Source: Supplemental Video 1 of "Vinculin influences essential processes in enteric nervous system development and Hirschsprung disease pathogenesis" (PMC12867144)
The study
The authors ask what vinculin (VCL), a protein linking cells to the matrix and to each other, does in the formation of the gut's nervous system. They delete Vcl only in neural crest cells of mouse embryos, using Wnt1-Cre, and examine the embryonic gut.

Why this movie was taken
It is live imaging of E12.5 hindguts kept ex vivo, comparing two genotypes side by side: Control on the left (Wnt1-Cre; Rosa26-YFP) and Vcl cKO on the right (Wnt1-Cre; Rosa26-YFP; Vcl f/f). Green is YFP, which marks enteric neural crest cells (ENCCs), the precursors of enteric neurons and glia; unlabelled gut tissue is dark. Confocal z-stacks were taken every 5 min for 12-15 h according to the methods; the clock printed in the file runs from 0 to 240 min in the first and last frames. Scale bar 200 µm. Gut orientation is not labelled in the frames.

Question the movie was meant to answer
How do ENCCs move and arrange themselves in the hindgut over time, and does this differ between control and Vcl cKO?

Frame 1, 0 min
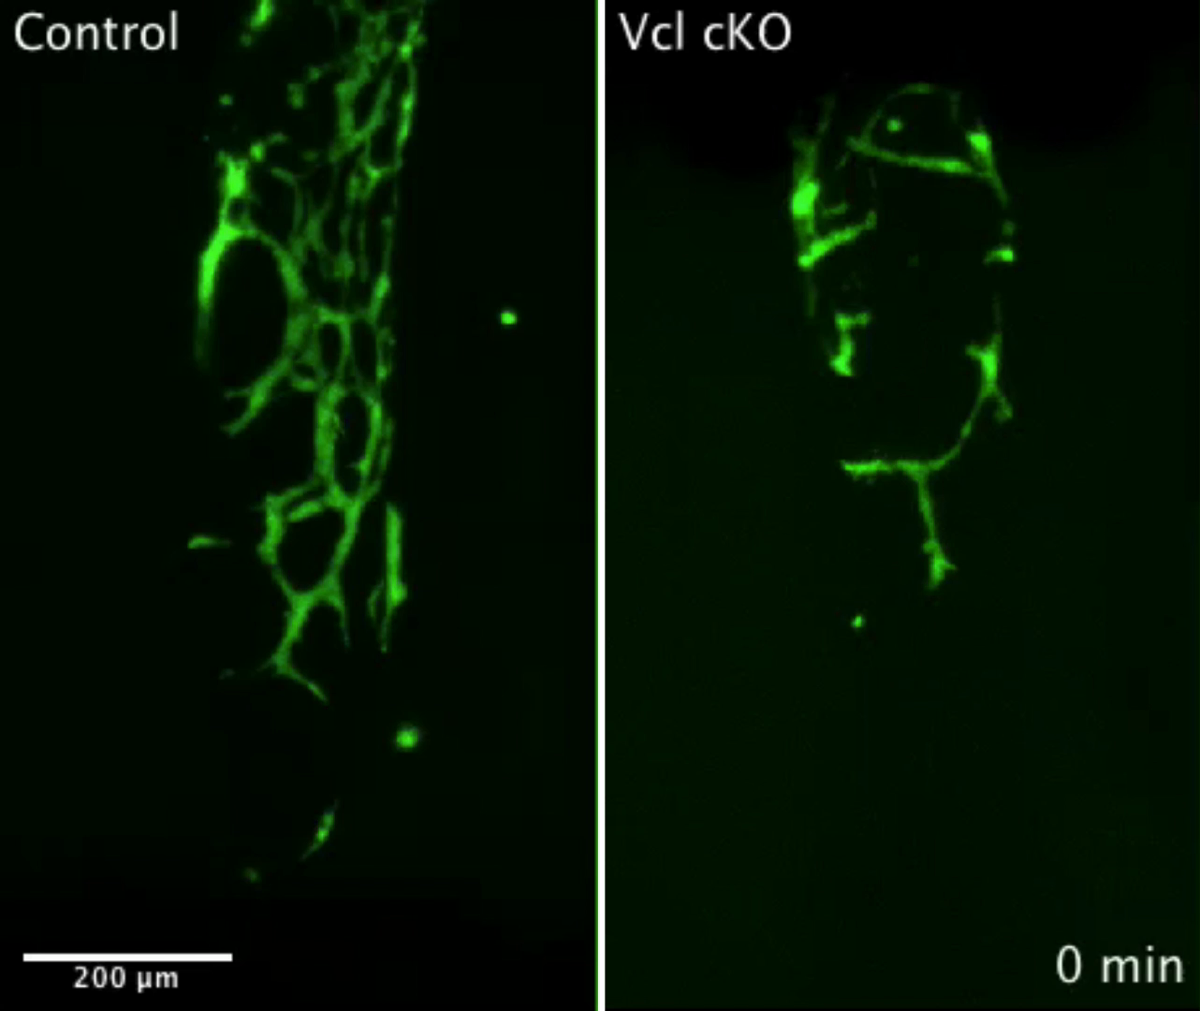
Enteric neural crest cells are colonizing the embryonic hindgut, where they will form its neurons and glia. From other work, vagal crest cells advance caudally through the mesenchyme, driven by proliferation and by GDNF–RET and endothelin-3–EDNRB signalling; at this stage they reach the mouse colon both through the caecum and across the mesentery (PMC3725693). They move mostly as chains, holding one another through cadherins and gripping matrix through integrins. Vinculin couples both kinds of adhesion to actin, through α-catenin and talin, and strengthens them under load. Because Wnt1-Cre deletes Vcl only in the crest lineage, the surrounding mesenchyme should still have it, so the experiment probes what the migrating cells themselves need.

At the start, control cells already form a branching network whose strands join into closed loops. It thins toward one end, probably the caudal wavefront, where tapered tips protrude, an elongated cell lies about 100 µm ahead and a small faint body lies beyond that. Vcl cKO cells occupy the tissue far more sparsely, as short, separate strands and clusters with few closed loops. The foremost strand is a branched chain with a blunt, knobby tip, cut off from cells farther back on its wall by a gap of about 65 µm; one isolated round cell lies about 30 µm farther along the gut, toward the other side. The mutant cells can therefore still elongate and form chains. One frame cannot say whether the sparseness reflects slow or misdirected migration, weak cohesion, fewer cells, or a different stage or gut region.

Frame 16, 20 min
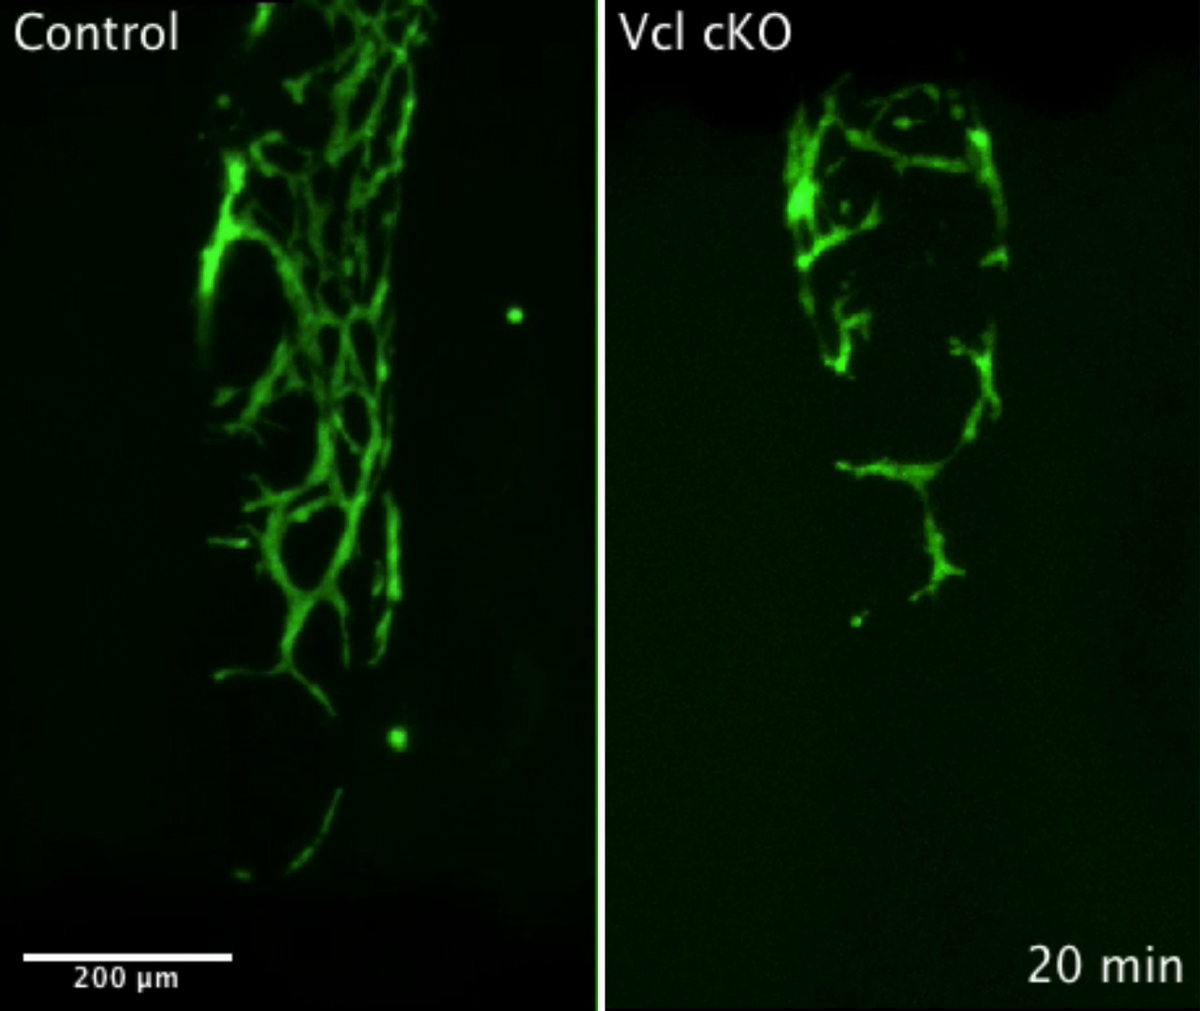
Crest cells in both hindguts are actively probing, but neither population has moved far in 20 minutes. Control cells at the wavefront push the leading tip ahead by roughly 15 µm, and on the other side of the same fork a faint cell or process that lay just detached at 0 min becomes joined by about 10 min. The lone cell ahead stretches from about 65 to 95 µm, extending at both ends. Behind them the network stays connected while it remodels: one mid-network loop shrinks as its strands draw together.

Vcl cKO cells also protrude, so losing vinculin has not abolished this ability. The foremost chain's blunt tip spreads into a fork, advancing only about 10 µm, and nearby clusters put out short side processes. The link joining the leading branched chain to the cell just behind progressively thins to a thread without clearly breaking. Weakly reinforced cadherin contacts could yield like this under traction, but ordinary elongation of a cell's trailing process would look the same, and control chains also remodel. In the rearmost mutant tissue the area occupied by YFP cells grows by about a third while the control's does not, so crest cells are arriving or spreading there, or the tissue is settling into the imaged depth.

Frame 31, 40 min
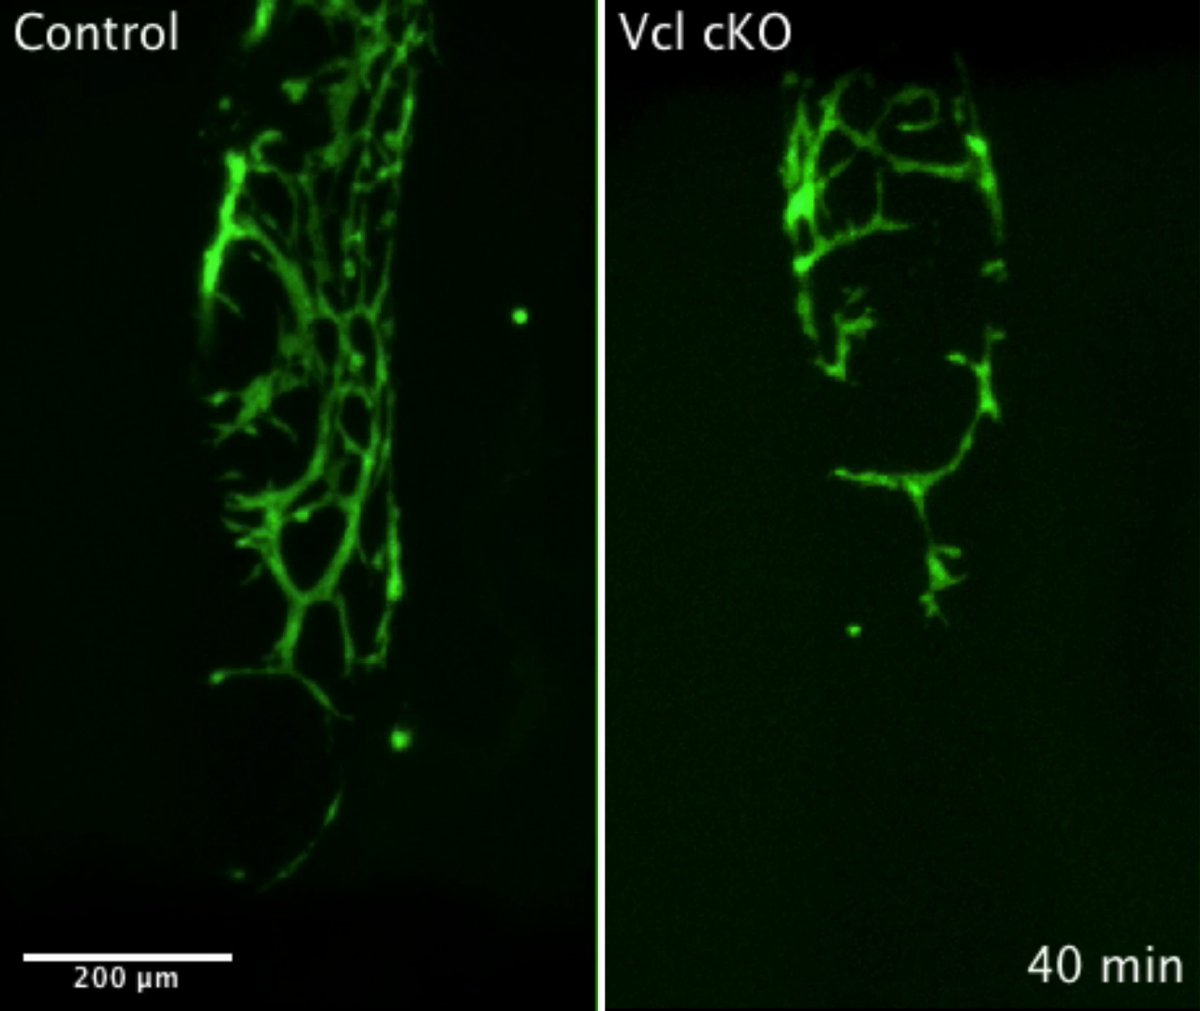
Crest cells in both hindguts are now making new contacts, though the two wavefronts still differ. In controls, two neighbouring strands near the front become bridged, closing a loop, and side processes multiply along one flank. The lone cell ahead extends its leading end roughly 20–30 µm farther, while its trailing end and the main front each put out a very faint thread toward the other. A gap of about 20 µm still separates the threads, so no contact is visible.

Vcl cKO cells can build connections too: a lateral strand lengthens and sends up a fine process that meets the strand behind, enclosing a new loop. Their thinned link has thickened again, so my earlier suggestion of yielding adhesion is weakened; cytoplasm or a cell probably moved into it. The foremost cell narrows to a thread at its rear and splits its front into several short protrusions, gaining about 15–20 µm. Roughly half of that is shared: the chain's branch point and the isolated round cell ahead both shift about 10 µm the same way, so the gut is probably lengthening or sliding as well. Vinculin loss could impair adhesion-dependent stabilization of protrusions, but control cells also branch.

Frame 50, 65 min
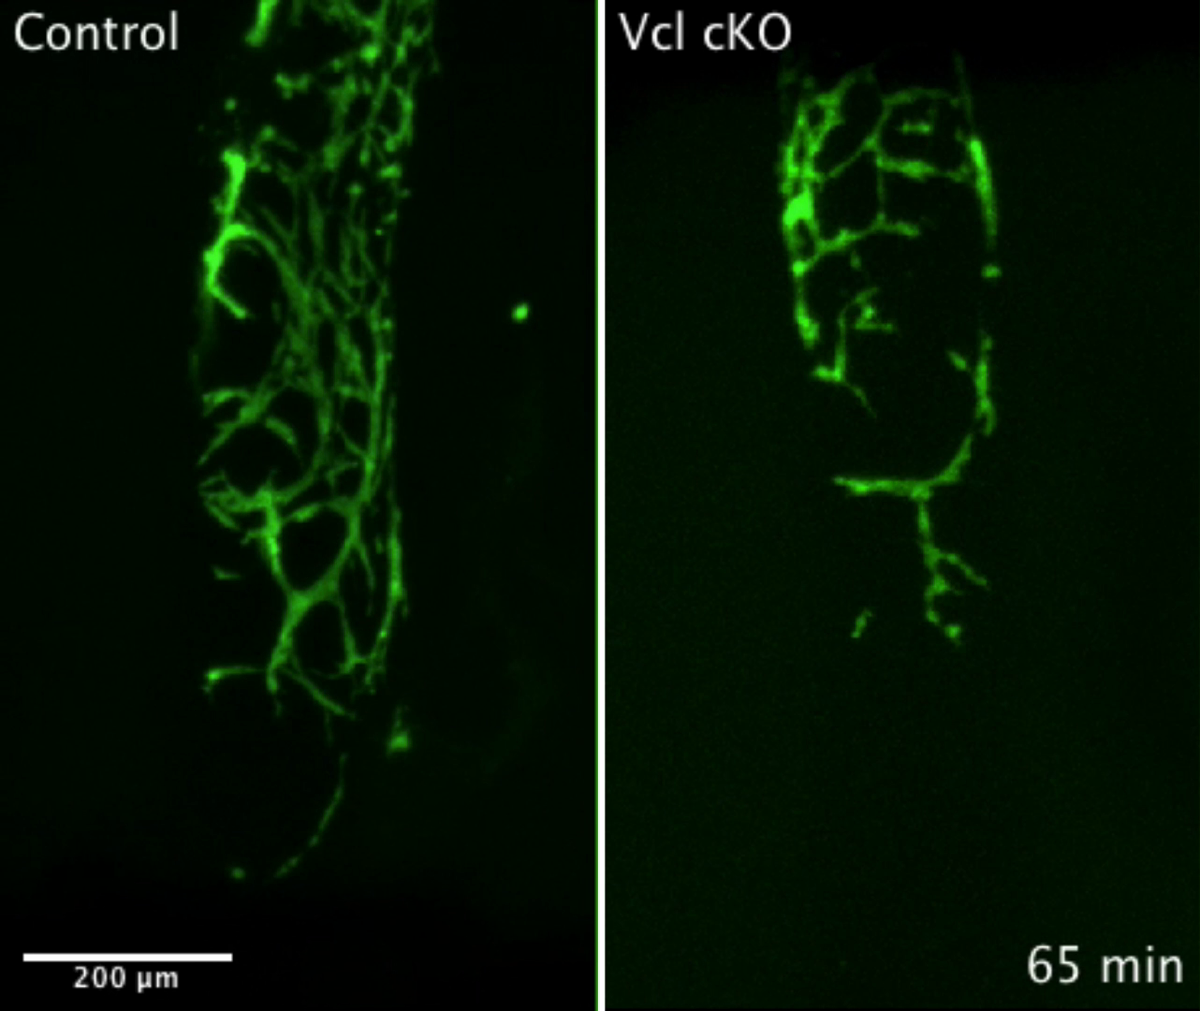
Crest cells in both hindguts are breaking and remaking contacts more than they are advancing. Vcl cKO chains part in two places: the lateral strand splits from the cluster ahead, and the link behind the leading chain opens a small gap. That revives the idea of weakly reinforced adhesion, though a thread too thin or out of plane to see may remain. Control cells also uncouple, as one arm of the front fork separates and mid-network loops give way to oblique strands, so separation alone is not mutant-specific. In normal mouse colon, crest cells are known to swap neighbours and detach from chains (PMC3725693). The dense control network probably offers more alternative connections.

The foremost mutant cell's rear thread thickens, perhaps as cell material follows, while its tip gains about 20 µm and a side branch lengthens. The new mutant loop persists. Control side strands gain perhaps 25 µm. The lone cell's leading end pulls back slightly and becomes beaded, but its trailing thread grows toward the network and nearly meets a thread from the front fork by 60 min, without a visible join. In each gut, a round spot sprouts a process, so these are probably isolated crest cells spreading, possibly after mitotic rounding; the mutant one is already about 40 µm long.

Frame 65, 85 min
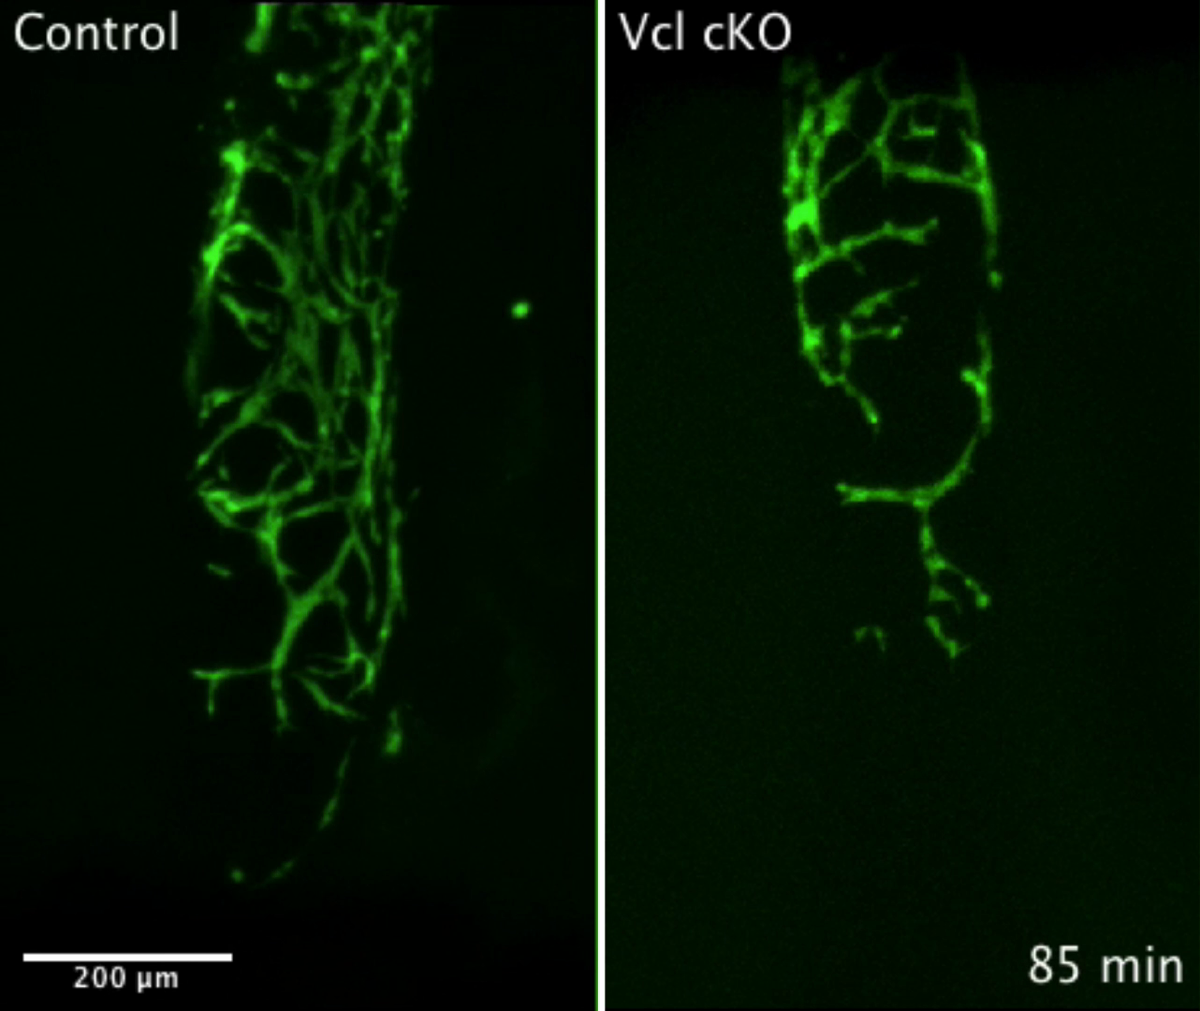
Crest cells in both hindguts keep swapping contacts, and the mutant's separations prove partly reversible. Along one flank, Vcl cKO cells bridge the gap between a wall-hugging strand and the cluster ahead, forming a continuous chain whose tip thickens and advances about 15–20 µm. The gap behind the leading chain also narrows to a thin link. Cells lacking vinculin can therefore rebuild contacts; whether these bear normal load is unknown.

Other mutant contacts do not last. The fine process that closed the new loop fades by 85 min, probably retracting, while the side strand it came from lengthens. At the wavefront, the foremost piece separates visibly from the branched chain, yet its tip gains only about 15 µm.

Control cells move the central front tip roughly 35 µm and fork a side arm, still backed by a connected network. The long cell ahead becomes more beaded without advancing, consistent with thinning or partial retraction. Control progress currently looks faster at the main front, but this is one gut per genotype.

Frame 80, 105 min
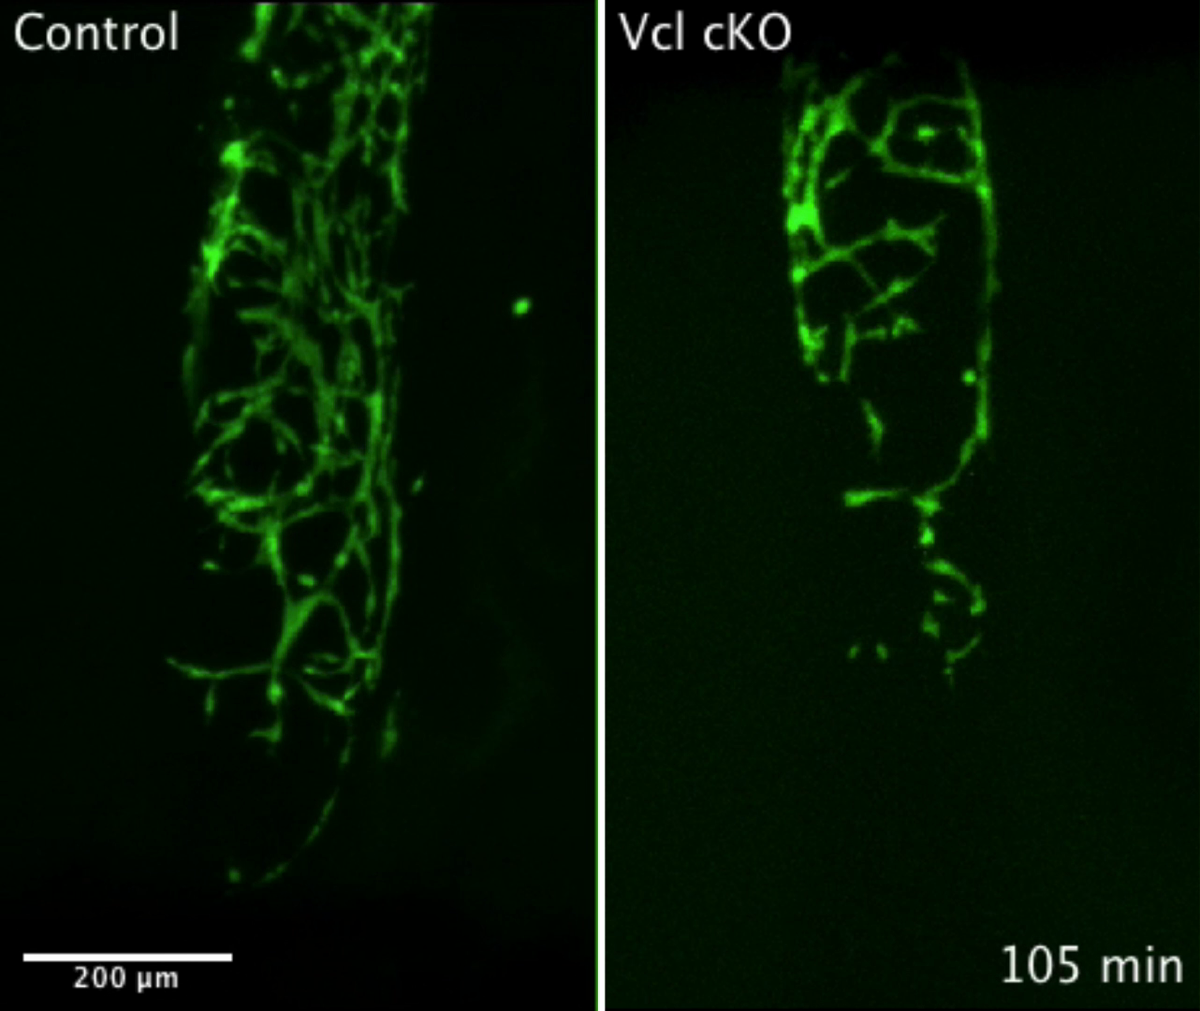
Vcl cKO cells are repairing one connection while losing several others. Along one wall the weak link behind the leading chain fills in and thickens, and farther back a fine process again joins two side strands, restoring a loop. Yet the chain on the opposite flank comes apart: its tip cell detaches first, then the bend behind it opens. The leading chain thins into separate pieces, even as its side arm curves toward the foremost piece, whose tip gains about 15–20 µm. Beside it, the isolated mutant cell, stretched into an arch at 85 min, separates by about 95 min into two bodies some 30 µm apart. That could be cell division, or one spread cell whose middle has thinned below view. Mutant cells can thus form and reform contacts; probably fewer of those contacts hold under traction.

Control cells now advance less along the gut: the central tip gains about 15 µm, while one arm reaches about 25 µm sideways and its side branch separates. The faster control progress I noted therefore slackens. The lone cell's beaded process comes close to the network around 95 min, without clearly touching it, and its far end stays put. So far the clearer contrast is network continuity rather than tip speed.

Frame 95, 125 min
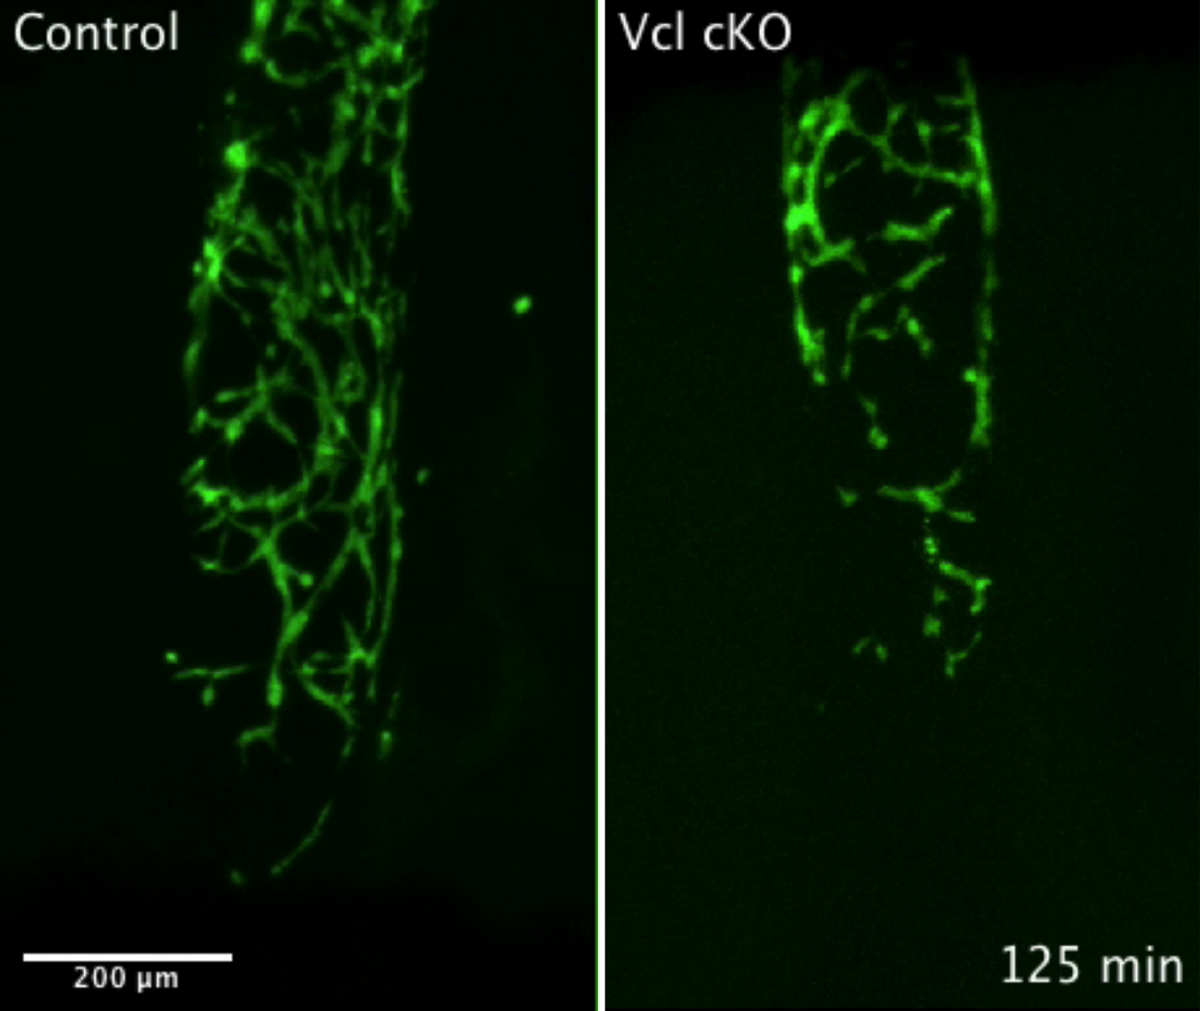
Vcl cKO cells trade one wall connection for another while their front breaks up. By about 115 min the link behind the leading branched chain opens, so the repair I noted at 105 min has not held and the chain is parted from its followers. Farther back on the same wall, however, cells close the gap of about 65 µm that had been open since the start. The leading chain sheds the end of its side arm, while its connection toward the foremost piece thins to beads. In the rear, a cross-strand splits and the re-formed loop opens. The mutant front gains no ground beyond about 115 min, although cells still sprout: the chain puts out a new side branch, and of the two isolated bodies ahead, one extends toward the other, almost touching it.

Control cells fragment at their front too: the sideways arm detaches, and the lone cell loses its beaded process. Their central side arm nevertheless turns along the gut and gains roughly 20 µm, and strands behind remain extensively interconnected. Weak adhesion under traction could explain the mutant breaks, but because control strands also bead and part, ordinary remodelling or imaging stress could contribute.

